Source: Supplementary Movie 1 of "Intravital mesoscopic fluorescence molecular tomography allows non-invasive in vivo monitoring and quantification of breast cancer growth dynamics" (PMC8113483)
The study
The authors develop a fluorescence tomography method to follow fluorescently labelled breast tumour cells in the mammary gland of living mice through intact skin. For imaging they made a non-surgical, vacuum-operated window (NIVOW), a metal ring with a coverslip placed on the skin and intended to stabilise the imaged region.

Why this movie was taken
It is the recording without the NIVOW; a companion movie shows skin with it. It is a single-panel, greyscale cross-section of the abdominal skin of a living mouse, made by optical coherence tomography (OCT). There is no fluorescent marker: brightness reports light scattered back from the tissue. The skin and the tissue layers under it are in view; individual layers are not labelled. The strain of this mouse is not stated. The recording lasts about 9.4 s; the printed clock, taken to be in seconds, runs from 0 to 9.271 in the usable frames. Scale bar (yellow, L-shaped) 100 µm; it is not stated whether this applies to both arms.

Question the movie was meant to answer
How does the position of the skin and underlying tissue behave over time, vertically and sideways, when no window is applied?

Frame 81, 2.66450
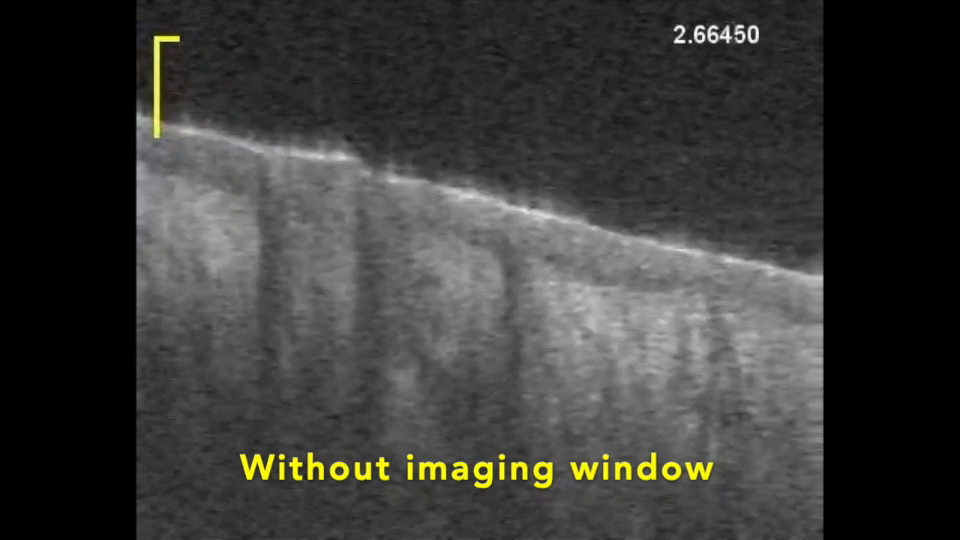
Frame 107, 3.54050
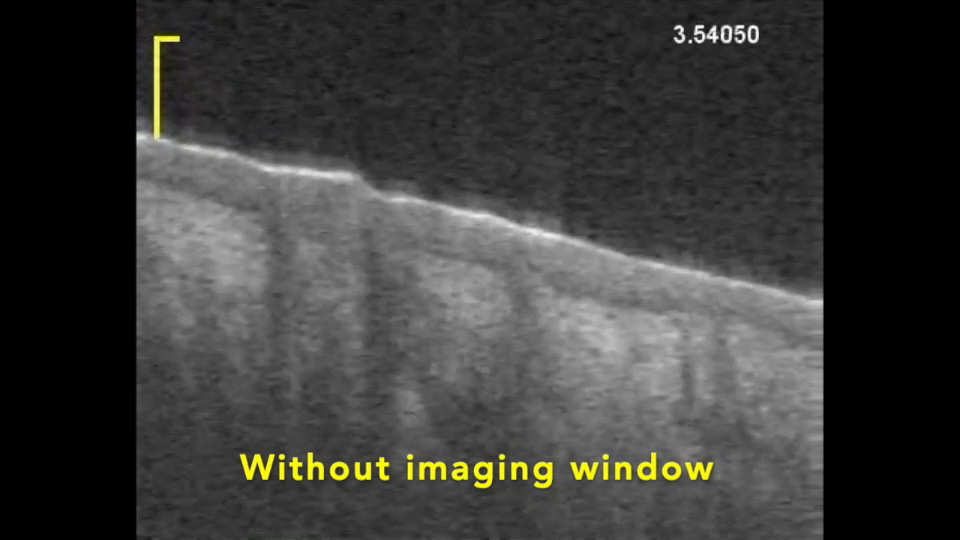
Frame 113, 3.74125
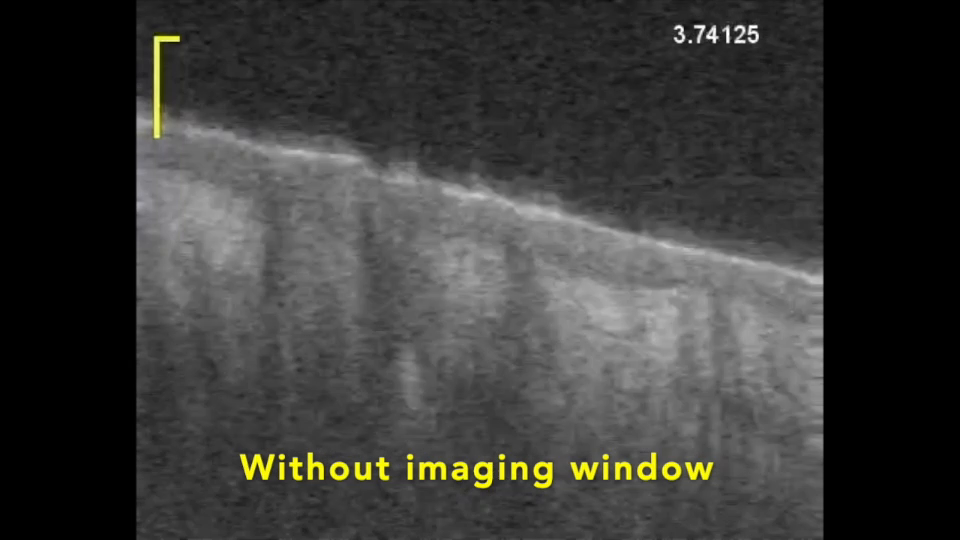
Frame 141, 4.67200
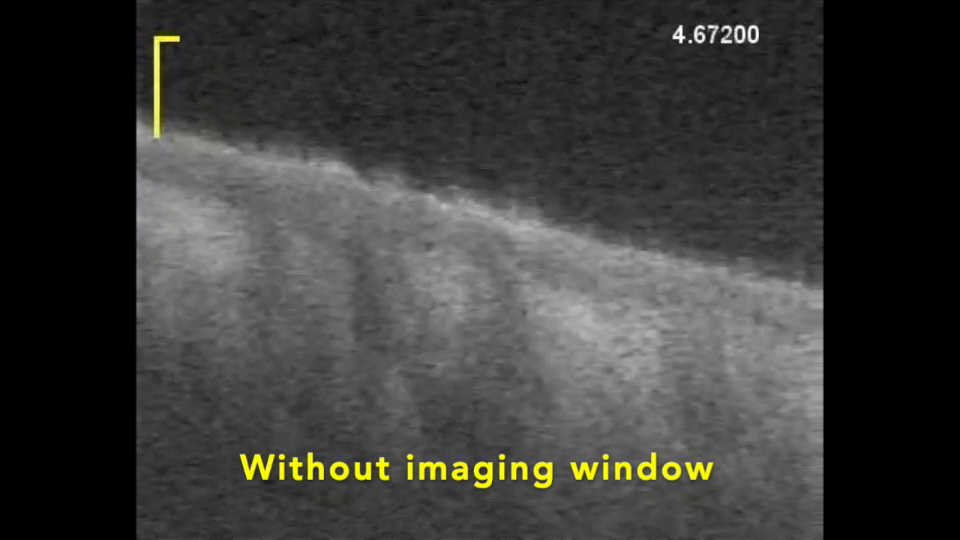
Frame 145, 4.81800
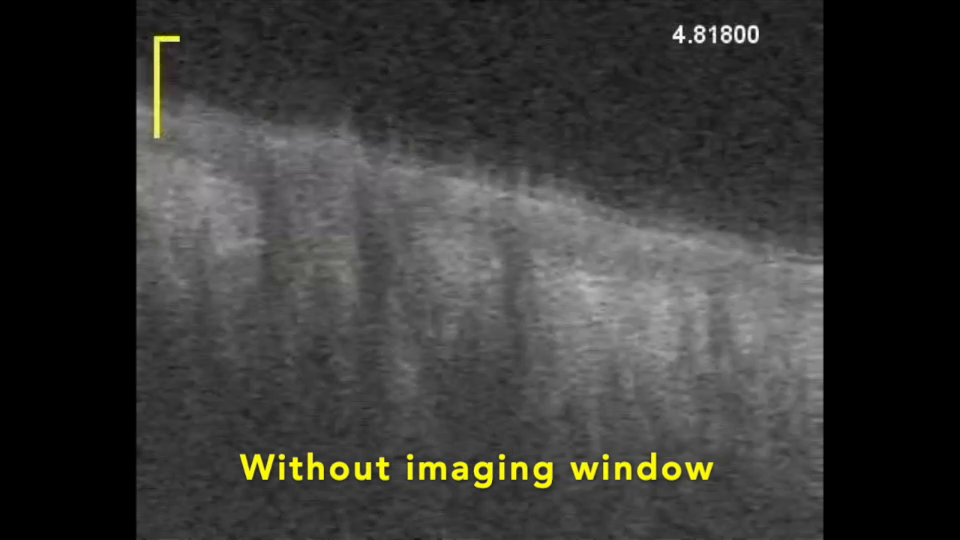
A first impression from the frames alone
Skin follows a repeatable loop: sideways slide leads height on both the push and the recoil. The frame-by-frame notes show that in every breath the dermal landmarks have covered a larger share of their slide than the surface has of its lift. The landmarks are then almost home while the skin is still about 40-65 µm high (frame 145, clock 4.818, shows shadows near rest under a raised, blurred surface). Two components driven by one force through one elastic attachment should rise and fall in proportion, so a consistent phase lead suggests two mechanical pathways. A guess is that chest-wall or fascial tension drags the loosely attached skin tangentially while abdominal displacement lifts it more slowly. For tumour tracking, vertical position alone would then not predict sideways position, so gating on height would leave a lateral error.

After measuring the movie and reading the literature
Breathing mouse skin returns along another path
In all nine breaths recorded from one anaesthetised mouse, the belly skin slid sideways and lifted, but on the way back the slide was nearly finished while the skin was still raised, so its height alone does not tell where it is sideways.

What moves the belly skin could not be tested: the movie has no airflow, chest or out-of-plane record, the scan was not knowingly reversed, and it shows one mouse for nine seconds. What can be tested is the path, and it is a loop.

With each breath the skin is pushed up and to one side in about a tenth of a second, falls back, and waits. I followed one block of dermis in both directions. It rises about 164 pixels and slides about 100 to the left. At lifts of 20-35 pixels it is 27 pixels along its slide on the way up (four frames, 23-31) and 6 on the way down (18 frames, 0-12). A second, independent measurement finds the rise further along the slide than the recoil in nine of nine breaths, with one sense of loop in all nine. The block method gives that sense in eight of nine; breath 175 lost its key frames to blur.

The recoil makes most of the loop. Two frames after the peak 6% of the slide remains but 22% of the lift, which then decays over 0.23 s. On the rise the skin bows 8-15 pixels toward the slide in eight breaths; in breath 78 it is 1 pixel, in a frame where the blocks disagree. The time lead there is under one frame.

Simulated straight-line motion, averaged and raster-skewed as the scanner might do, stayed within 2 pixels of its line. Frames of both scan parities show the same gap. With the vacuum window no loop is seen.

My explanation, inferred, is ordinary respiratory hysteresis: a fast push and recoil, then slow settling of the abdominal wall. Two separate pulls would fit but are not shown, since viscous tissue alone gives a lag. Sliding out of the plane could add to the slow tail.

The paper plots height and sideways position against time, and its height trace has the tail, but it reports only peak-to-peak values. It never plots one against the other, and its data table was not available. The nearest paper opened describes different inhale and exhale paths in human liver; limits of gating on abdominal height are also in print. What is left as new is the same kind of loop in one mouse's skin.

In this recording, choosing frames by height alone would leave a sideways error of about a fifth to a quarter of the slide. The horizontal scale is uncertain.

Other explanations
1. Scan timing or in-frame averaging. The first simulation was coarse (3 px steps) and had a fixed offset. A finer one with four sub-scans, left-to-right raster or alternating direction, and accelerating rise or decelerating fall, kept straight-line motion within -2.0 to +1.0 px of its line (32 cases), against +8 to +15 and -7 to -40 px observed. Even and odd scans show the same gap, 7 and 3 rise frames, but parity as scan reversal is my guess. A true reversal of the scan was not recorded, so the first reader's direct refutation test remains unrun. Under 3% for the whole loop.
2. Tilted surface: sliding on a slope mixes x into z linearly and cannot open a loop; method 2 also reads height at the moving landmark. About 2%.
3. Out-of-plane sliding on a slope along y making part of the z tail apparent. Not excluded; matches of 0.97-0.98 in the tail argue against a large change of section. About 10%.
4. Two mechanical pathways (tangential chest or fascial pull plus slower abdominal lift). Compatible with the early slide on the rise; not separable here. A phase lead does not by itself prove it, because viscous loss in one tissue also gives a lag. About 20%.

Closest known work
Nearest: PMC11005968 (opened by passages), 4DCT of 112 liver segments in 14 patients; inhale and exhale trajectories differ (over 1 mm in 4%, 2% and 13% of segments by axis, up to 5.0 mm). Same: different path in and out. Differs: human internal organ by CT. Left as new: the same kind of loop in mouse abdominal skin by OCT, in one animal.
PMC3097646 (passages): abdominal marker height need not predict target position; no loop measured.
PMC9345384 (passages): anaesthetised mouse breathing with very short inspiration and decaying expiration; lung X-ray signal, no sideways motion.
PMC7187339 (passages): review of motion artefacts and gating in small-animal microscopy; no loop in the passages read.
PMC5714426 and PMC8217050: search results only, not opened.

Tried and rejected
Results that went against the reading, or failed: breath 78 rise frame only +1 px from the line by method 1 and a time lead of 0 ms; breath 175 loop area -0.04 by method 1; at onset, frames 42 and 75 show z slightly ahead of or level with x, within noise; recoil at 20 px not reached in breath 273 because the movie ends.

Corrected from my first version: time leads are usable in six breaths, not five; the comparison with a check ignored a fixed offset and is replaced by a check.

Rejected: first edge trackers, biased high in blurred frames; too small a lateral range; a check gave no output. The epidermal band (25-55 px) has too little texture during motion, so skin-surface-versus-dermis shear, part of the first reader's wording, could not be tested. Slanted shadows on the rise may come from averaging scans within a frame (inference), so they are not used. The 2.47 Hz x jitter in Movie 2 follows scan parity by about 0.7 px, probably a sampling effect.

